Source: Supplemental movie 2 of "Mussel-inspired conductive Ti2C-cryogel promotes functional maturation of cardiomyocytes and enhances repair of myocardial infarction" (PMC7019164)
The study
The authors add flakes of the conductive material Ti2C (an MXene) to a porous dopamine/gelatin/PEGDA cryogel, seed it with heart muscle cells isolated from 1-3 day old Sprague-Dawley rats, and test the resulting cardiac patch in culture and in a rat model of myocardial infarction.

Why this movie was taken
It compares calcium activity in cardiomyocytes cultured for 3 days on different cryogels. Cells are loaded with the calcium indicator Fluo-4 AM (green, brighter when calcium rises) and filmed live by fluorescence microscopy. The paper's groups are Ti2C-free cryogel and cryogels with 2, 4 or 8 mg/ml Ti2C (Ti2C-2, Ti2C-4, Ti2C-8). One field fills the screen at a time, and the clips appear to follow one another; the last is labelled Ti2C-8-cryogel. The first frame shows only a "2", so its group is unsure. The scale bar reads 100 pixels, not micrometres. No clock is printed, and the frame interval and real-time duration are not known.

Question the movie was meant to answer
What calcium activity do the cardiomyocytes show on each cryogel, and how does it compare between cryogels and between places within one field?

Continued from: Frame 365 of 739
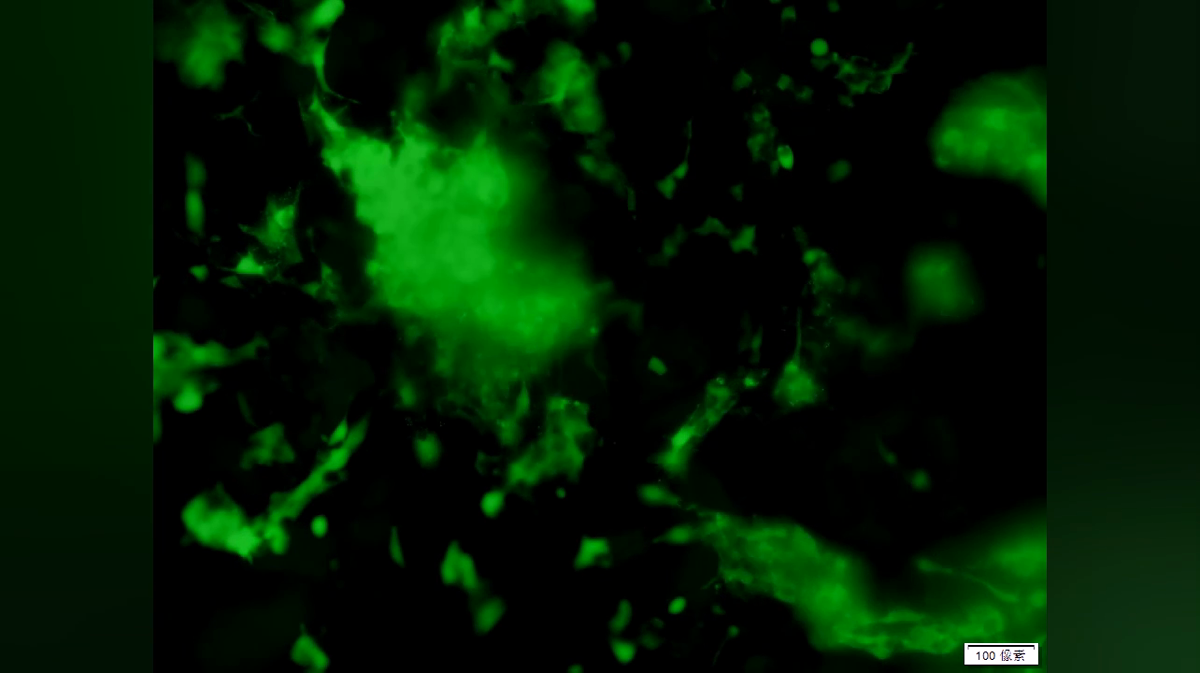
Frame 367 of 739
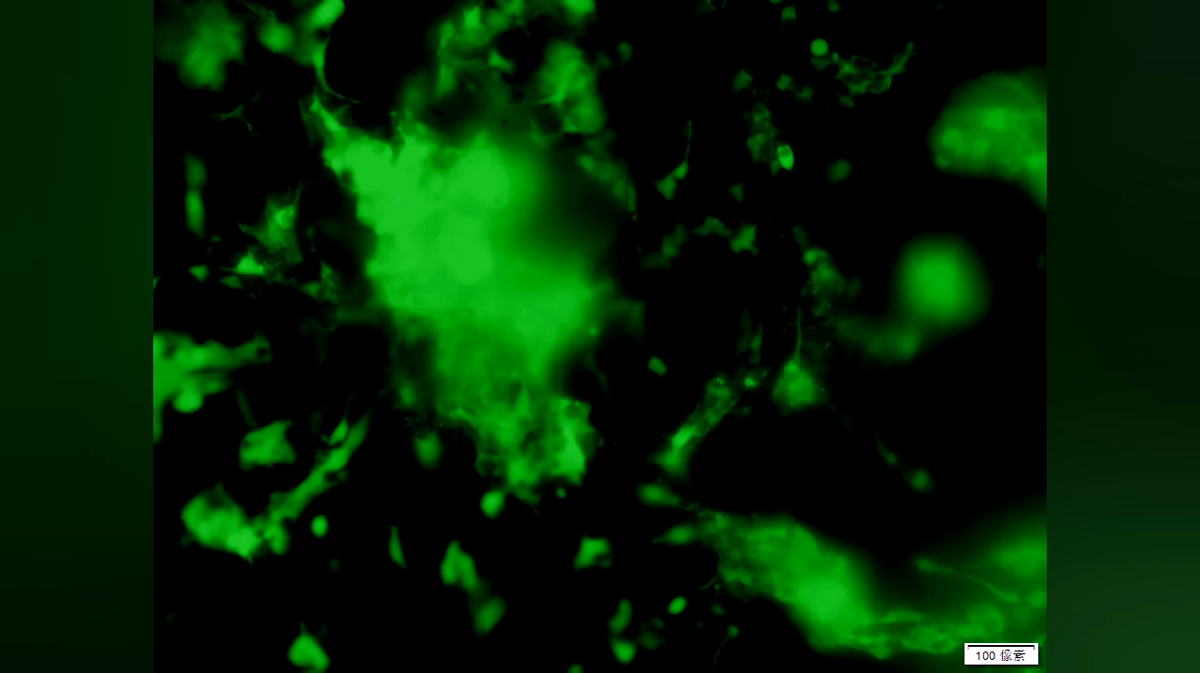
Heart muscle cells in this field now fire again, and with the dissolve nearly over this is the clearest calcium transient so far. Within two frames Fluo-4 jumps in the central mass and its lower extension, in the rounded clump across the gap to the right, in part of the lower-right band and in a small clump to the lower left, while the left-edge mass has risen only partway. It comes about 14 frames after the transient that began at 353, so the tissue is beating repeatedly. Many small and spindle-shaped cells between the clumps barely change, so this is not the dissolve or a whole-field brightening; those cells are probably non-muscle or quiescent. So fast a rise fits excitation opening L-type channels and triggering sarcoplasmic reticulum release.

The dim tissue that lights up below the central mass joins it to a clump that looked separate, so gap junctions could carry excitation through both. The distant clumps rise in the same interval, which suggests coordination, but hidden cellular bridges, scaffold-assisted coupling or coincident pacing could each explain it. Recovery is not yet visible, and the group remains unlabelled.

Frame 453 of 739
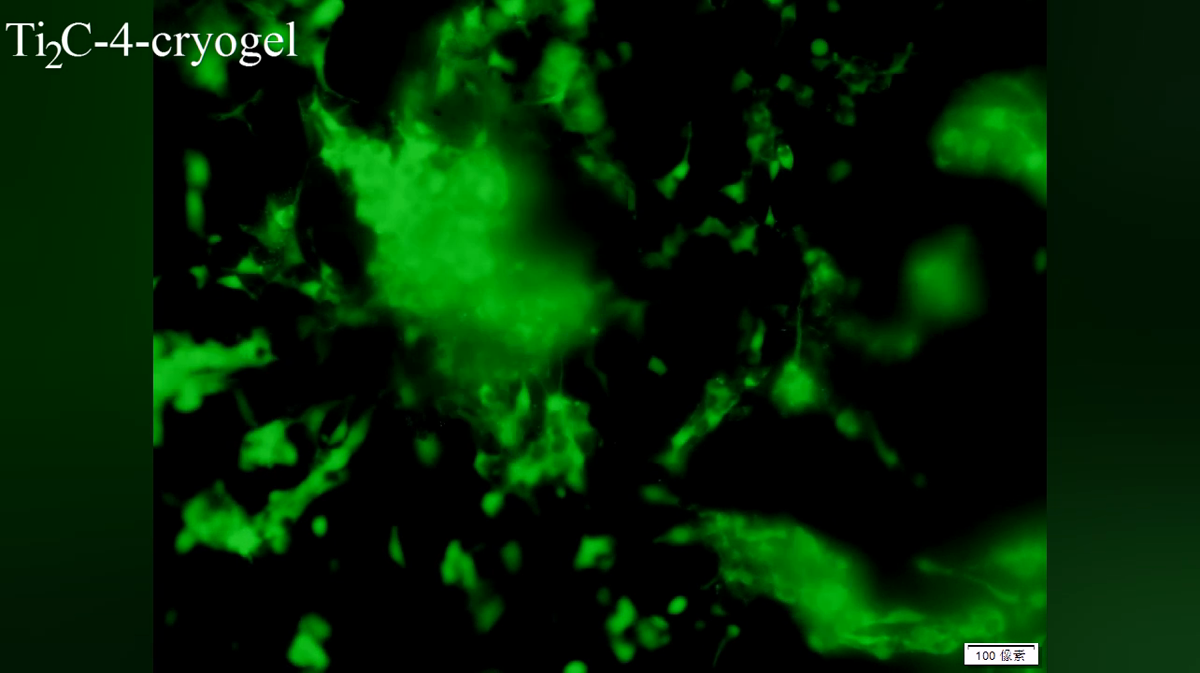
The Ti2C-4 muscle tissue completes the strong transient and then beats four more times, with much of the field joining each beat. Fluo-4 peaks at about frames 399, 413, 429 and 449-451 in the central mass, its lower extension, the rounded clump, the lower-right band and the left-edge mass. The rounded clump roughly doubles each time, and all recover within about 6 to 10 frames, as SERCA and the sodium-calcium exchanger clearing calcium would produce. The central mass looks less variable partly because it is already near the display ceiling. After a 32-frame gap from 367, the intervals are 14, 16 and 20 frames.

The beat has an order where the images catch it. At 397 the central mass and its extension are up while the rounded clump, band and left edge are near rest; these follow at 399. The left edge also lags the centre at 371, 415 and 451. That suggests a pacemaker in or near the central mass, with excitation spreading outward. The left edge is still bright at 453 because it fired last, not because it fires separately.

The rounded clump's pointed corner appears from 393 to 421, is gone from 425 to 437, and returns at 439, through high and low calcium alike. It therefore does not track each beat, and contraction is not shown.

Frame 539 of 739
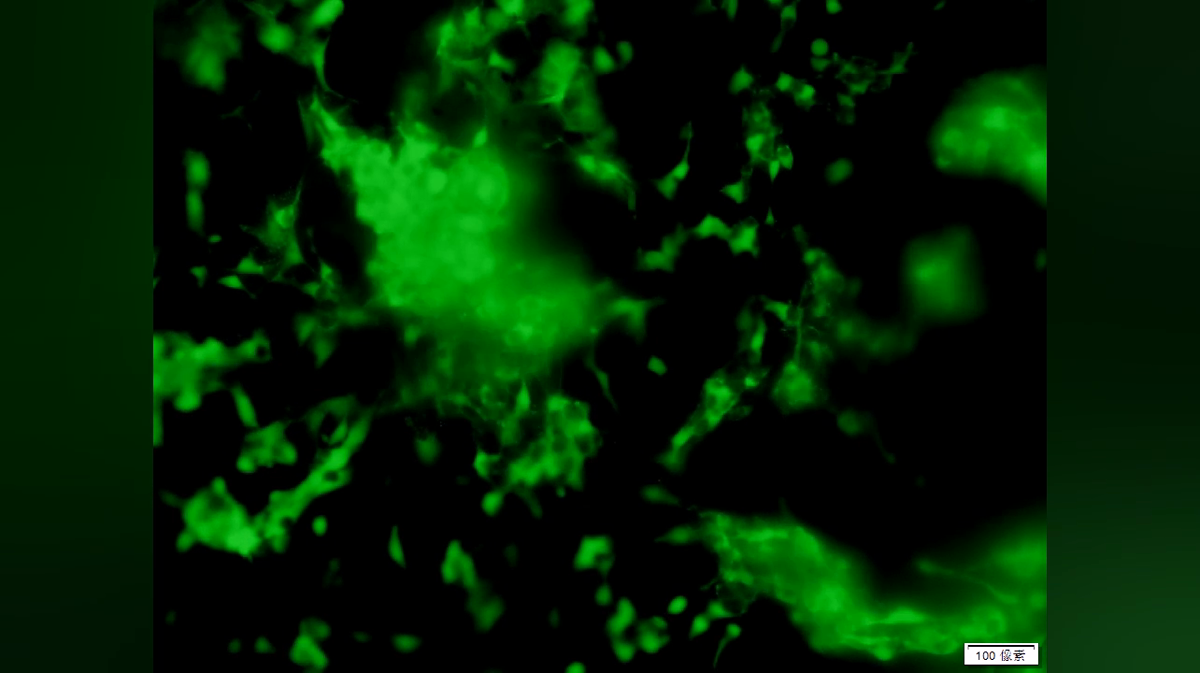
The Ti2C-4 muscle tissue fires five more shared calcium transients. Fluo-4 peaks at about frames 467-471, 487, 501, 517 and 529 in the central mass and its lower extension, the rounded clump, the lower-right band and the left-edge mass, each followed by recovery consistent with SERCA and exchanger clearance. The left-edge and rounded clumps are back near rest by about 463, so the rise at 467 is a new beat for them too. The intervals are 12 to 20 frames, so firing is sustained and moderately irregular. At 517 the central mass is barely raised while the outer tissue is high, probably because its brief peak fell between images.

The order seen earlier repeats. At 485 and again at 499 the central mass and its extension are already high while the rounded clump and left edge remain near rest; both follow within two frames. This supports outward spread from a central pacemaker. Connected tissue could carry it through gap junctions, but the path across the dark gaps is not visible, and scaffold-assisted coupling or hidden bridges remain possible.

The rounded clump's pointed corner comes and goes over roughly 40 to 55 frames, present at the bright peaks of 487 and 501 and absent at 467 and 517. It may be one cell on its own slower cycle; it is not evidence of contraction with each beat.

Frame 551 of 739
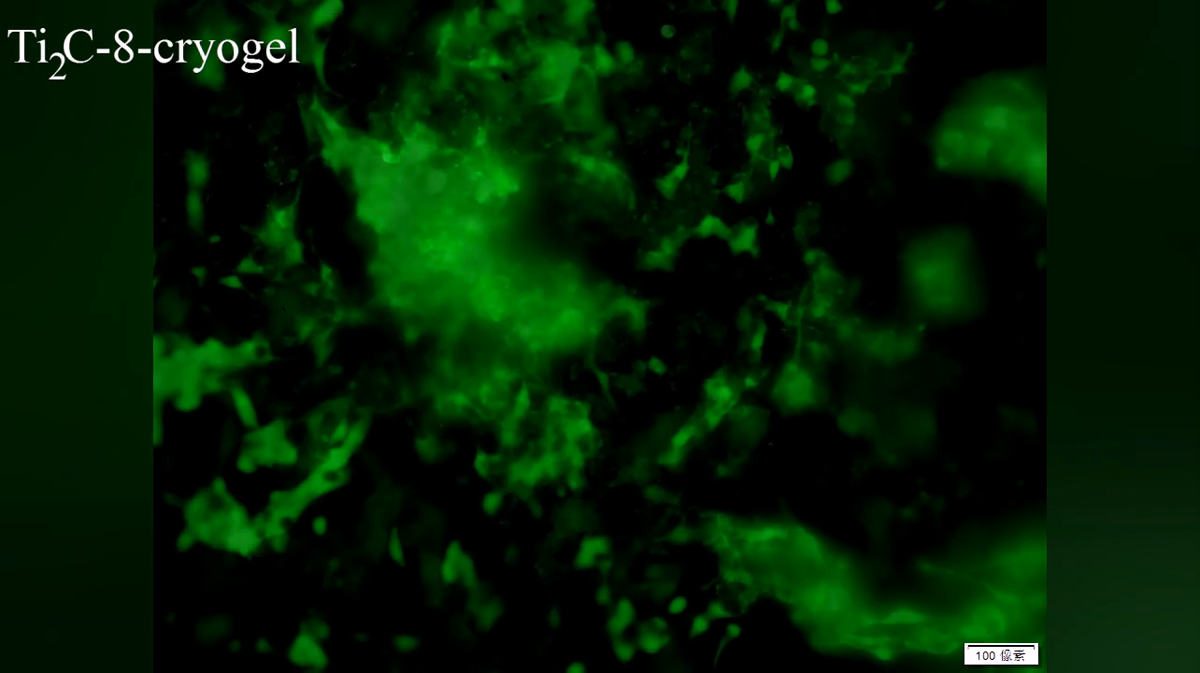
The Ti2C-4 muscle tissue fires once more as its clip ends, again from the centre outward. Fluo-4 jumps in the central mass and its lower extension at frame 543, while the rounded clump across the gap and the left-edge mass stay near baseline. Those two rise only at 547, against the fade of the dissolve that has begun, and are falling again by 549.

The central mass and its extension rising together fits gap-junction coupling. The distant clumps lag by about four frames, longer than the roughly two frames resolved at 397, 485 and 499, but in the same order. No earlier beat shows them ahead of the centre. A consistent leader suggests a pacemaker in or near the central mass and conduction to the outer tissue with a variable delay; entrained separate pacemakers could look similar. This is about the twelfth beat visible in this field, counting the one seen through the dissolve near 353.

The fine bright specks in the central mass by 551 are probably incoming Ti2C-8 cells or debris, not calcium release; that group's activity cannot be judged yet.

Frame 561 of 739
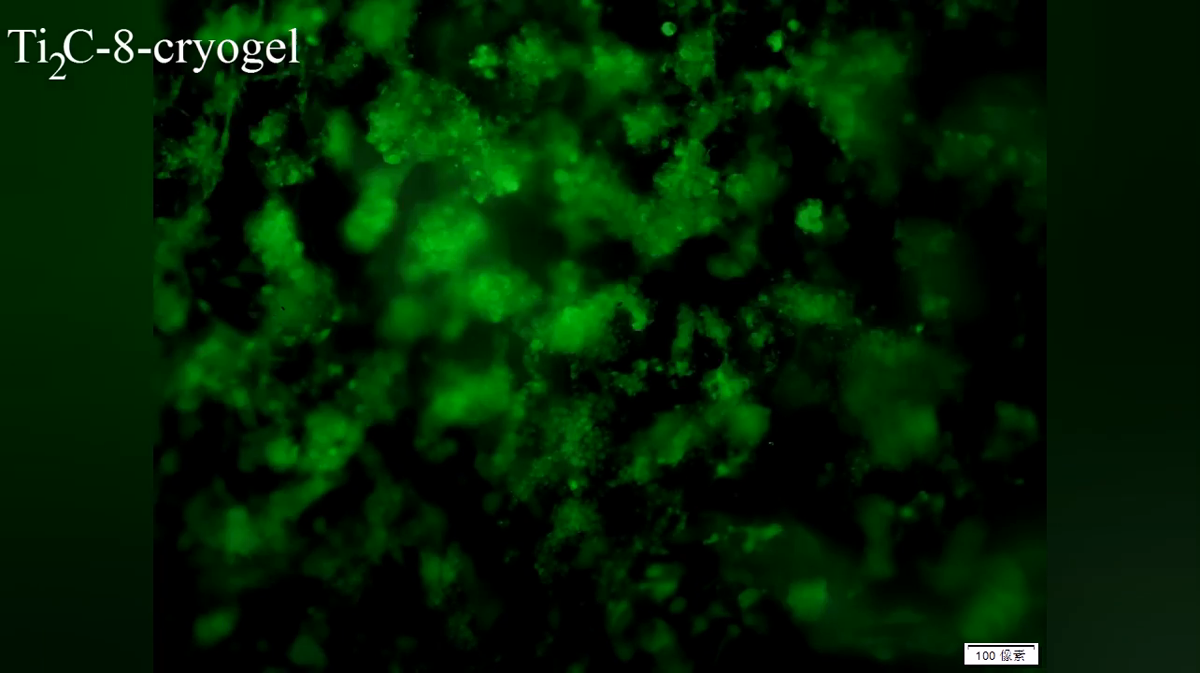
The muscle cells on Ti2C-8 fire as their clip takes over. For their share of the mix, the compact clump right of centre and clumps on the left are moderately raised at frames 553 to 557 and down again at 559, an early, partial transient. By 561 Fluo-4 has jumped to about twice the resting level or more in clumps along the left side and in the compact clump, and has risen less in the upper-right mass. The Ti2C-4 central mass and lower-right band meanwhile simply fade, which is dissolve rather than calcium clearance. The granular clump at lower centre and the blurred mass to its right change much less.

So abrupt and uneven a rise fits release in many clumps at nearly the same time, through hidden tissue bridges, scaffold-assisted coupling or coincident pacing. Only a fall would complete the beat at 561.

The fine specks now lie on distinct granular clumps, supporting their origin in this field; they may be small rounded cells or fragments. The cells form many clumps at different depths, so visible gaps do not prove isolation.

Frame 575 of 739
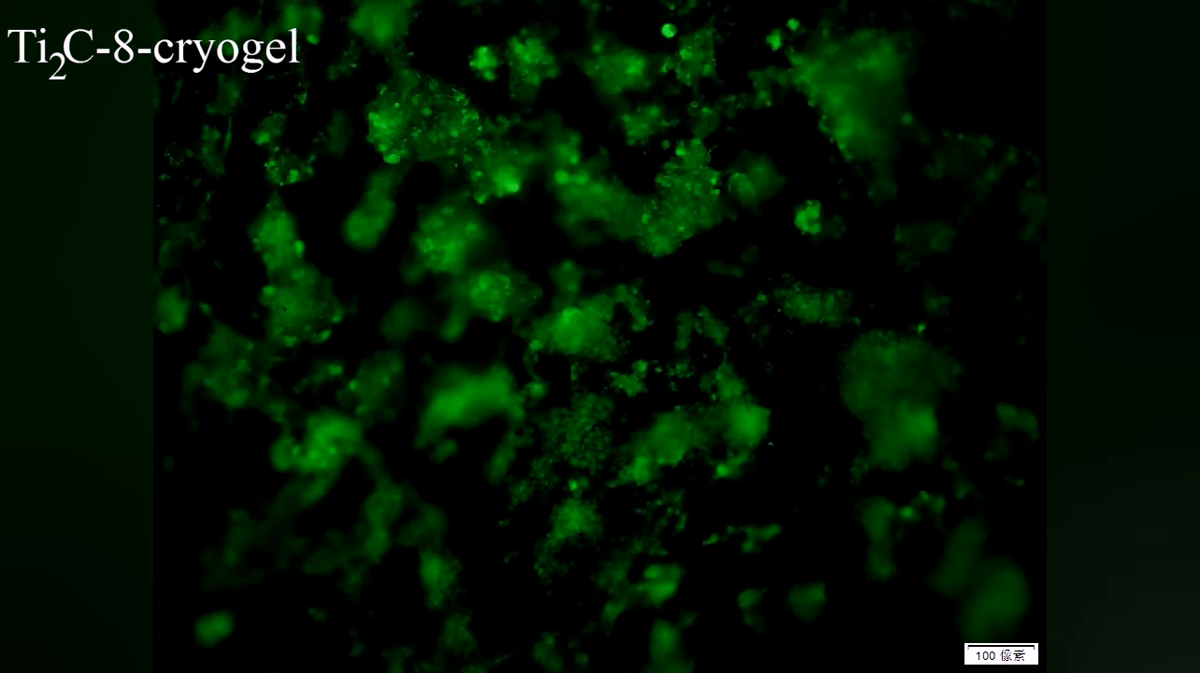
The Ti2C-8 muscle tissue fires repeatedly, with many clumps cycling calcium in phase. Fluo-4 falls by frame 563, which confirms the transient at 561, is high again at 565, stays high in the images seen up to 573 and drops by 575. A dissolve cannot produce that rebound. The clumps and thin strands on the left, the upper central masses and a small compact clump to their right rise and fall together. The large right-hand mass changes only a little, and the granular lower-centre clump and an elongated clump beside it stay nearly steady, so this is not lamp flicker.

The agreement across visible gaps fits excitation shared through hidden bridges or aided by the scaffold, though gap junctions alone could suffice. A whole swing from high to low takes two frames or fewer, and frames 569 to 573 repeat one image, so what looks like a plateau could hide beats. Firing is at least as frequent per movie frame as on Ti2C-4, but the clips may not play at the same speed, so real rates cannot be compared.

The specks stay bright as the tissue around them dims, so they are probably non-cycling rounded cells or fragments. Contraction is not clear.

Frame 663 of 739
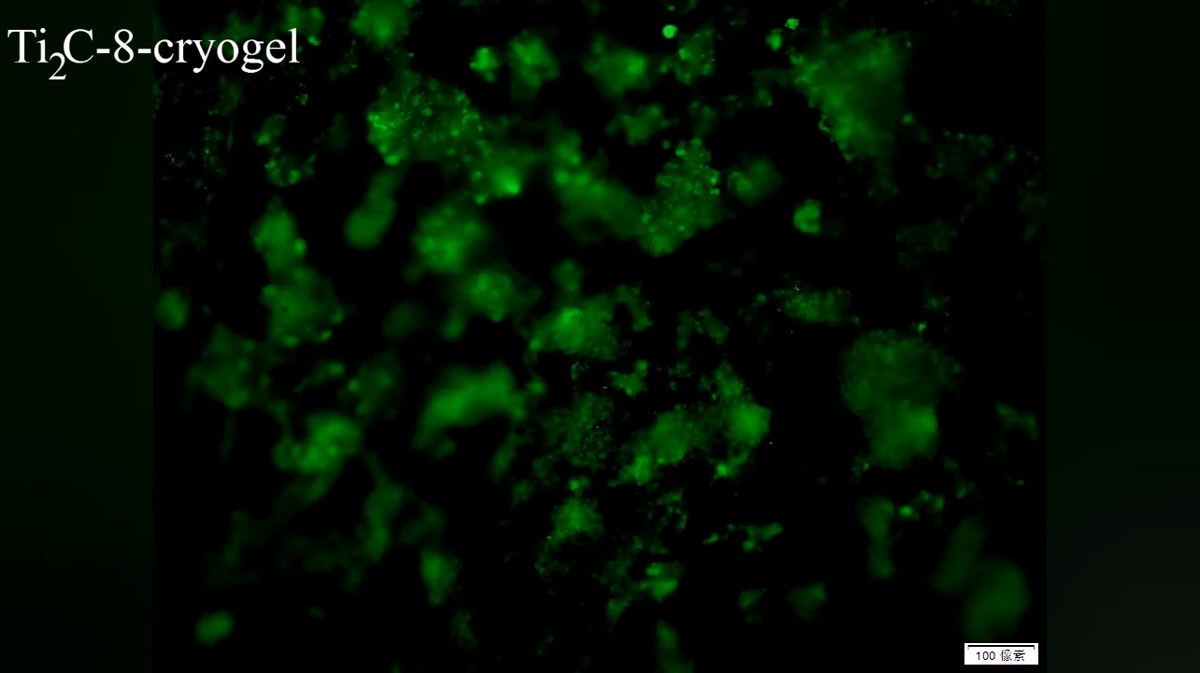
The Ti2C-8 muscle tissue keeps firing fast, shared calcium transients through this stretch. Fluo-4 rises at least eleven times, near frames 577, 583, 593, 597, 609, 613, 619, 629, 635, 645 and 651, in the left-side clumps, the upper central masses, the upper-right mass and the compact clump beside them. Strong beats double the left-side clumps and nearly triple the compact clump, and their peaks and troughs coincide in every sampled image. The rise fits sarcoplasmic reticulum release, and the fall fits SERCA and exchanger clearance. The intervals seen, 4 to 16 frames, are uneven; repeated images and swings as fast as the sampling could hide beats, so this is a minimum.

The granular lower-centre clump and the elongated clump near it stay almost flat, and the large right-hand mass rises only modestly, so participation is uneven. The thin upper-left strands light up with the clumps and nearly vanish between beats, so they probably contain active muscle cells and might be part of the hidden bridges.

One cell on the lower edge of the speckled upper clump has its own slow rhythm: it is bright at 577-583, 611-615 and 653-657, staying high through troughs of its neighbours. It is probably uncoupled or a different cell type. Clumps look broader when bright, but out-of-focus glow explains that, so contraction remains unclear.

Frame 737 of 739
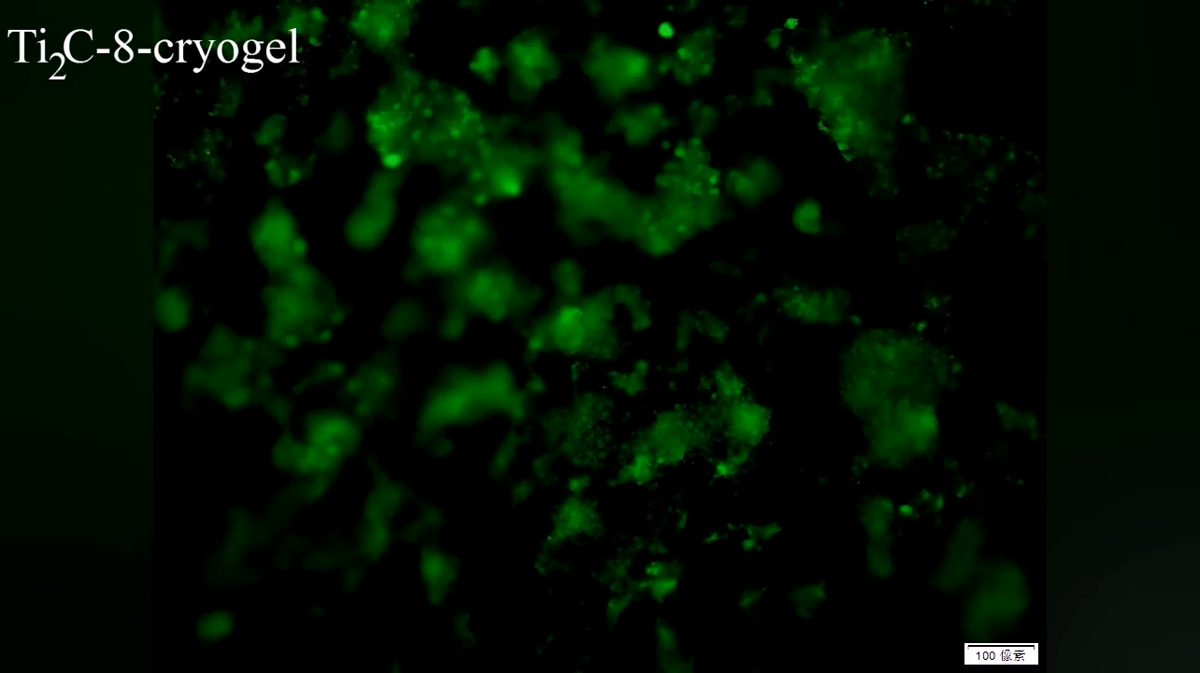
The Ti2C-8 muscle tissue goes on firing shared calcium transients to the end. Fluo-4 rises near frames 667, 677, 687, 701, 705, 717, 721 and 729 across the left-side clumps, their thin strands and the upper central masses, and falls after each, as SERCA and exchanger clearance would produce. Some rises, such as 687, reach only partway, either weaker release or images that missed the peak. A small rise at 737 may start another. The granular lower-centre clump again barely joins.

The cell on the speckled upper clump's lower edge flashes at 687-695 and 737, so its rhythm of about 35 to 45 frames persists out of step with the tissue around it. This is its own calcium cycle rather than cells pulled through focus. The field softens gradually from about 697, which can account for the compact clump looking rounder, so contraction is not shown.

Across the clips, one linked group fires on the control, separate sites fire on their own schedules on Ti2C-2, most large masses fire in a centre-first order on Ti2C-4, and most clumps fire in phase on Ti2C-8. Tissue following one active clump covers about a tenth, 1-2%, two-fifths and four-fifths of the fluorescent area. That fits conductive help, but one field per gel, differing cell density and unknown playback speed prevent attributing it to Ti2C or comparing rates.

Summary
Neonatal heart muscle cells can fire spontaneously. Excitation opens L-type calcium channels, the entering calcium releases more from the sarcoplasmic reticulum, Fluo-4 brightens, and SERCA and the sodium-calcium exchanger then restore baseline. Gap junctions can share excitation between touching cells.

On the Ti2C-free cryogel, one linked group of thick clumps fired about seven transients (55-61, 77-81, 89-91, 109-113, 131-137, 153-157, 177-183), by up to 40%, while most of the field stayed steady. On Ti2C-2, several sites fired separately: the upper stalked clump about every 8 frames, a left-hand group once (235-241), the rounded clump at 279, 305 and 321, and the upper column at 289, 299, 317, 331 and 341. On Ti2C-4, a thick central mass and distant clumps fired about twelve times between 353 and 547, mostly 12 to 20 frames apart, the centre leading wherever the images resolve an order. On Ti2C-8, many separate-looking clumps flashed in phase at least 19 times after 565, while a granular clump barely joined. Brightness changes at 197-221, 343-367 and 543-569 are mixed with dissolves, although beats show through near 353 and 561.

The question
The movie answers in part. All four fields contain active cells; what differs most is how far the activity is shared. Tissue following one active clump covered about 11% of the fluorescent area on the control, 1-2% on Ti2C-2, 42% on Ti2C-4 and 79% on Ti2C-8. Ti2C-2 was active but uncoordinated, so there is no simple dose trend. Within fields, linked tissue fired together on the control, sites took turns on Ti2C-2, distant tissue followed the centre by two to four frames on Ti2C-4, and no delay was resolved on Ti2C-8. Real beat rates, conduction speed and a causal effect of Ti2C are not established: there is one field per gel, cell density and depth differ, many images repeat, the clips may play at different speeds, and beats on Ti2C-8 are as fast as the sampling. Contraction is not shown; apparent shape changes were glow, focus or changes not tied to the beat.

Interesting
1. On Ti2C-4 the central mass rose before the rounded clump and left edge (397, 485, 499, 543). A central pacemaker may drive the outer tissue across gaps. Confident of the order in those beats, unsure of the route. Fast calcium and voltage imaging, local pacing and a gap-junction blocker would test this.

2. On Ti2C-8, clumps separated by visible gaps flashed together, and thin strands lit with those on the left. Cells along pore walls may carry excitation, the scaffold may assist electrically, or contraction may pull through the gel: human cardiac spheroids without direct contact synchronised when a shared spring-mounted surface linked them mechanically (PMC8313529). Confident of the shared timing, unsure of the route. Three-dimensional imaging for troponin and connexin 43, cutting strands, blocking contraction, and a non-conductive gel of matched stiffness would separate these.

3. On Ti2C-2 the upper stalked clump pulsed about every 8 frames while the rounded clump and column kept slower schedules, and the lower column stayed silent. They probably have separate pacemakers. Confident of the mismatch, unsure of the cause. Pacing one site and watching the others would test coupling.

4. On Ti2C-8, one cell on a speckled clump flashed only every 35 to 45 frames (577-583, 611-615, 653-657, 687-695, 737), out of step with its neighbours, and a granular clump stayed nearly steady. They may be uncoupled, non-muscle or dying cells. Confident of the timing, unsure of identity. Viability dye, troponin and vimentin staining, and local caffeine would help.

